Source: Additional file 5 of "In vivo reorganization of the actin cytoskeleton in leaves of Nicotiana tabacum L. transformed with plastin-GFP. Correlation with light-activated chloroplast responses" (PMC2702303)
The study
The authors made a stable transgenic tobacco line (Nicotiana tabacum cv. Samsun) expressing truncated human plastin fused to GFP, which labels the actin cytoskeleton. They use confocal microscopy of living leaf tissue to ask how actin organization relates to light-activated chloroplast movements.

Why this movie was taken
It is one of three time series the text cites for actin strands in cells irradiated with strong light. It shows several mesophyll cells in a leaf piece. Green is plastin-GFP (actin); red is chloroplast autofluorescence, yellow-orange where the two channels overlap. The caption says the upper cell contains a nucleus. No drug or ion treatment is mentioned. The caption does not state the light colour or dose for this file, or whether frames are single optical sections or projections. One image every 2 min, 15 frames, so about 28 min if every time point is included; no printed clock and no scale bar.

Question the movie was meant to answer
Do the actin strands and the organelles in these cells change in form or position over time under strong light, and if so, how and where?

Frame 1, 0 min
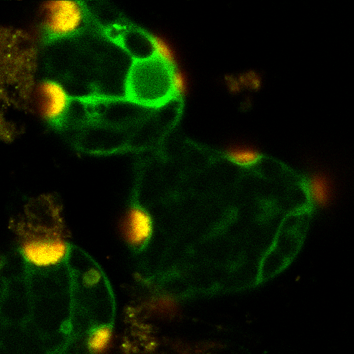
These are living tobacco mesophyll cells, each a thin shell of cytoplasm around a large central vacuole, with strands of cytoplasm crossing the vacuole. Actin filaments in the shell and strands normally serve as tracks for myosin-driven streaming and help to position the nucleus and chloroplasts. Plastin-GFP binds filamentous actin, though unbound probe also fills cytoplasm, so a diffuse glow need not mean filaments. In other work, phototropins sensing strong blue light drive chloroplasts to walls parallel to the light, an actin-dependent avoidance response. The movie asks whether strands and organelles are remodelled or moved under strong light.

At the start, the chloroplasts in this plane lie against the cell edges, several cupped by plastin-GFP on their vacuole-facing side. That placement fits avoidance, but one frame cannot show that light put them there. In the upper cell, the nucleus sits against the wall in a thick, plastin-rich sheath, its interior dimmer, probably containing unbound probe. A stout strand tethers this sheath to a chloroplast on the opposite side, and a dark rounded compartment, probably a vacuole lobe, abuts the nucleus. The middle cell has a thinner strand cutting across one end, and the lower cell has strands with small round bodies beside them, identity uncertain.

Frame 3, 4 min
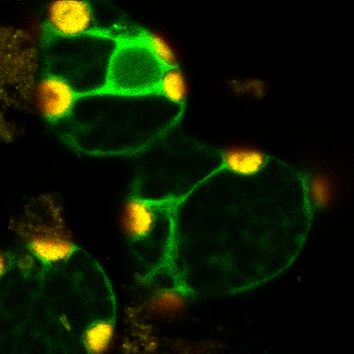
The cytoplasmic strands are being rebuilt within minutes, while most chloroplasts keep their places along the walls. In the middle cell, the strand across the far end is gone by 2 min as a short one appears at a chloroplast; by 4 min a branched plastin-rich network links three chloroplasts. Actomyosin probably pulls, slides and merges strands, with filament turnover contributing, but strands could also swing into this plane from above or below.

In the upper cell, the nuclear tether is interrupted in this plane at 2 min and continuous again at 4 min. The nucleus shifts about half its diameter, both along the wall and away from it, its sheath drawn into corners where strands attach, which suggests tension. The vacuole lobe beside it shrinks, then disappears from view. The nucleus and several chloroplasts show fuller profiles, so a slight focus change or movement in depth may contribute. Without a dark or weak-light comparison, none of this can be assigned to strong light.

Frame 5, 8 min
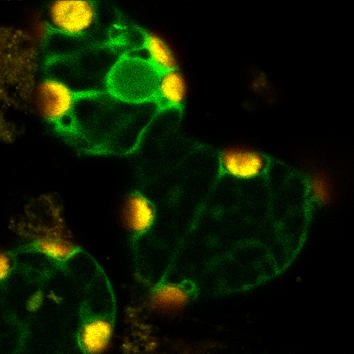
The cytoplasm around the nucleus is being redistributed. The upper cell's nucleus reverses, sliding back along the wall by about a quarter of its diameter in 4 min while moving only slightly farther inward. Its plastin-rich sheath first thins on the vacuole side, where the nucleus bulges at 6 min, then becomes a rounder, thinner rim by 8 min. The tether weakens as the sheath loses its corners, supporting the idea that strands had been pulling on it. Dark compartments, probably vacuole lobes, open beside the nucleus and below the tethered chloroplast.

The layer along that cell's lower side is replaced by a strand running inward from the nuclear region. Probably cytoplasm regrouped as a vacuole lobe expanded behind it, though local retraction from the wall is possible.

The middle cell's network is reduced by 6 min to one short strand from a chloroplast to the wall; a faint strand links two chloroplasts more clearly by 8 min. Most chloroplasts barely shift, so strand remodelling need not carry them along. The lower cell's upper chloroplast shows less of itself while the middle cell's lower one shows more, so organelles probably move or turn in depth individually. In the lower cell, the small bodies change position.

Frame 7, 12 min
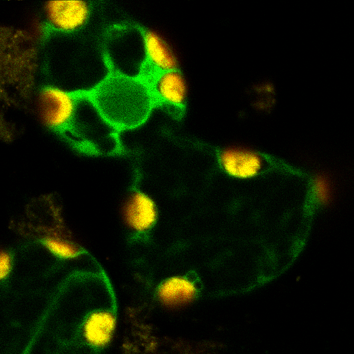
The upper cell's cytoplasm now suspends its nucleus across the vacuole, probably by actomyosin pulling through rebuilt strands. The nucleus travels over half its diameter farther from the paired chloroplasts, mostly after 10 min. At 10 min the tether to the opposite chloroplast fades before reaching the sheath; by 12 min it is continuous, and strands also run to the upper cytoplasm, the chloroplast pair and the lower wall. The plastin-rich sheath regains corners at these attachments, strengthening the case for tension. The vacuole lobe beside the nucleus grows, but in tobacco suspension cells such compartments proved continuous in three dimensions (PMC1190192), so it may fill vacated space rather than push. The long lower strand is lost and a shorter one replaces it from the nucleus.

The middle cell loses its chloroplast-linking strand by 10 min, while the lower cell gains a long arched strand by 12 min. The lower cell's small bodies swap sides, then leave view, consistent with drifting in the vacuole; unlike the strands, they also emit in the chlorophyll channel, so they are probably not actin structures.

Chloroplasts stay at the walls, shifting by a quarter of a diameter at most, and the neighbouring cells' differing changes argue against one synchronous strand response.

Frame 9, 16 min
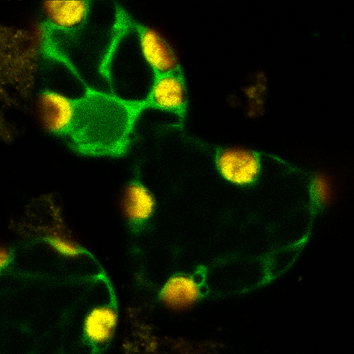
The upper cell completes the transfer of its nucleus across the vacuole. The nucleus covers just over half its diameter at a fairly even pace, and by 16 min rests against the opposite chloroplast and the lower wall's cytoplasm. The vacuole lobe there is squeezed out of view, while the plastin-rich layer beneath the nucleus thickens and looks streaked, perhaps with bundled filaments.

At 14 min the direct tether to that chloroplast is gone from this plane, yet the nucleus keeps advancing, so this tether alone is unlikely to be the pulling element; wall-side or out-of-plane actomyosin could contribute. Behind the nucleus, cytoplasm linking it to the chloroplast pair opens around a small lobe, then narrows to one strand as the lobes appear to merge, probably filling vacated space.

The middle cell builds an inward strand that branches to the wall. The lower cell's arch gives way to a straight strand from nearly the same wall site, suggesting a persistent anchorage. The chloroplast the nucleus reaches barely moves, so it does not come to meet the nucleus. The middle cell's chloroplast facing the upper cell, however, creeps over a quarter of its diameter along the wall, and the pair's lower member nearly as far.

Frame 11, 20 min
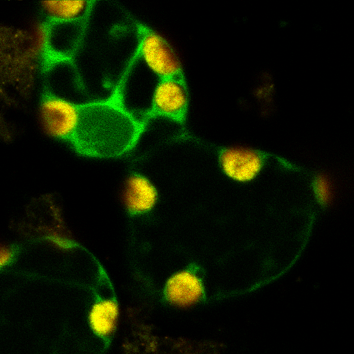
The upper cell's nucleus has nearly stopped, while the strands around it keep being rebuilt. It settles by only about a sixth of its diameter, partly matched by the neighbouring chloroplast. The streaked cytoplasm beneath it thins and the nucleus becomes slightly broader, as if seated against the wall, though a small depth change could contribute.

Behind it, strands converge by 18 min on a plastin-rich junction linked to the sheath, the walls and the chloroplast pair. By 20 min a straight strand joins the nuclear sheath to the pair's upper chloroplast, while the side-wall strand no longer reaches the nucleus in this plane. The junction probably slid or merged into the sheath. Substantial strand remodelling therefore need not move the nucleus.

The middle cell's branched strand collapses into a thickened wall layer by 18 min, which then thins. The lower cell's strand attachment shifts toward its nearby chloroplast, which also moves slightly toward it, so the anchorage I called persistent is mobile.

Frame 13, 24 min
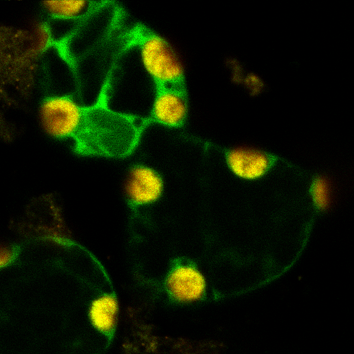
The upper cell keeps its nucleus seated but rearranges the cytoplasm around it. A small vacuole lobe opens between nucleus, chloroplast and wall at 22 min; by 24 min it is a notch beneath the chloroplast. Streaked plastin-rich cytoplasm then overlies the chloroplast-side half of the nuclear profile, while its far edge barely moves. Actin-containing cytoplasm probably slid over the nucleus, though the nucleus tilting or moving in depth would look similar.

The strand joining the sheath to the pair's upper chloroplast shifts its foot toward the opposite chloroplast by 22 min, fading partway, and is continuous again by 24 min. Cytoplasm thickens near the upper side wall, then resolves into strands, one again reaching the nuclear region.

Chloroplasts are not fixed: the pair's lower member moves about a third of its diameter away from its partner, mostly by 22 min, and two in the middle cell creep along the wall in different directions, arguing against whole-sample drift. The lower cell's strand becomes very faint at 22 min and remains so.

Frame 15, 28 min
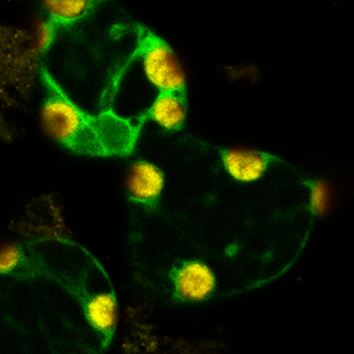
The upper cell's actin is reorganised around a nucleus that stays in place. By 26 min a plastin-rich line cuts across the profile, and by 28 min it runs from the lower wall past the chloroplast into a strand reaching the side wall. A smaller polygonal profile then lies beside a smoother compartment of equal plastin-GFP signal, far brighter than the vacuole. The streaked cytoplasm has cleared, so an actin bundle crossing or creasing one nucleus fits at least as well as cytoplasm covering part of it; a tilt could look similar. The side-wall strand has slid down against the chloroplast, while the strand to the pair is frayed near the nucleus.

Some chloroplasts creep: the pair's upper member moves about a fifth of its length toward its partner, and the middle cell's lower one moves about a quarter of its diameter along the wall, trailing cytoplasm. A faint strand crossing the middle cell at 26 min is gone by 28 min, while the lower cell's faint strand becomes a broad band joining two chloroplasts.

Over 28 min, strands remodel continuously and the nucleus relocates, while chloroplasts remain peripheral. Without a weak-light or dark control, strong light cannot be named the cause.

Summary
These mesophyll cells keep a thin shell of cytoplasm around a large vacuole. Strands crossing the vacuole contain plastin-GFP and are continually rebuilt, probably through actomyosin pulling, sliding and filament turnover. The upper cell's nucleus comes off the wall by 4 min, then slides back along it until 8 min as its sheath loses its corners. By 12 min new strands suspend it across the vacuole, and by 16 min it sits near the opposite chloroplast, over a diameter from its start. It nearly stops by 20 min, yet strands keep remodelling; cytoplasm overlies part of it at 24 min, and by 28 min a plastin-rich line divides its profile.

The middle cell loses its original strand by 2 min, builds others that collapse by 18 min, and shows a faint new one at 26 min. The lower cell replaces an arch with a straight strand by 16 min, then a broad band by 28 min. Chloroplasts stay peripheral but creep: the middle cell's chloroplast facing the upper cell travels over one diameter along the wall in 28 min, and the lower member of the upper cell's pair about one, mostly between 14 and 24 min.

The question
The movie answers partly. Strands and organelles clearly change form and position. Strands change within 2 to 4 min in all three cells, although some could swing through the plane. The nucleus's relocation is clearest from 8 to 16 min. Chloroplasts slide slowly along walls, best seen comparing early frames with 28 min, and several change profile, some growing as others shrink, so individual movement or turning in depth is likely. Material outside the cells stays still, so the shifts are not sample drift. Chloroplasts neither cross the vacuole nor gather together. Their peripheral placement fits avoidance but was present at the start. The companion series also show strands rebuilt every 2 min, but neither is identified as a dark or weak-light control, so strong light cannot be named the cause, nor can actin be shown to drive the movements.

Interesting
1. The nucleus advances from 12 to 16 min although its direct tether leaves the plane at 14 min, and a vacuole lobe opens behind it. In Arabidopsis leaf cells, nuclear avoidance of strong blue light depends on attached plastids, while another nuclear movement follows actin bundles without them (PMC4911103). Here the nucleus leaves the chloroplast pair and approaches a nearly still chloroplast, more like the second kind. The movement is certain, its driver is not. Test with z-stacks plus a tonoplast marker, actin or myosin inhibitors, and laser cutting of strands.

2. Chloroplasts in one cell behave differently: two of the middle cell's chloroplasts travel about one diameter or more, while its other two move only slightly overall. Local actin anchorage at the envelope may set mobility. I am fairly sure of the difference, unsure of the cause. Test by tracking chloroplasts in 3D with their plastin-GFP baskets, with and without latrunculin and in weak light.

3. Small dark compartments rimmed by plastin-GFP sit beside the middle cell's lower chloroplast in most frames from 8 to 28 min, ending on its trailing side. Such recurrence suggests organelles excluding the probe, though vacuole lobes remain possible. In illuminated Arabidopsis mesophyll, peroxisomes and mitochondria often lie close to chloroplasts (PMC9802074), so they are candidates. Test with tonoplast, peroxisome and mitochondrial markers, and free GFP to separate actin coats from cytoplasm.

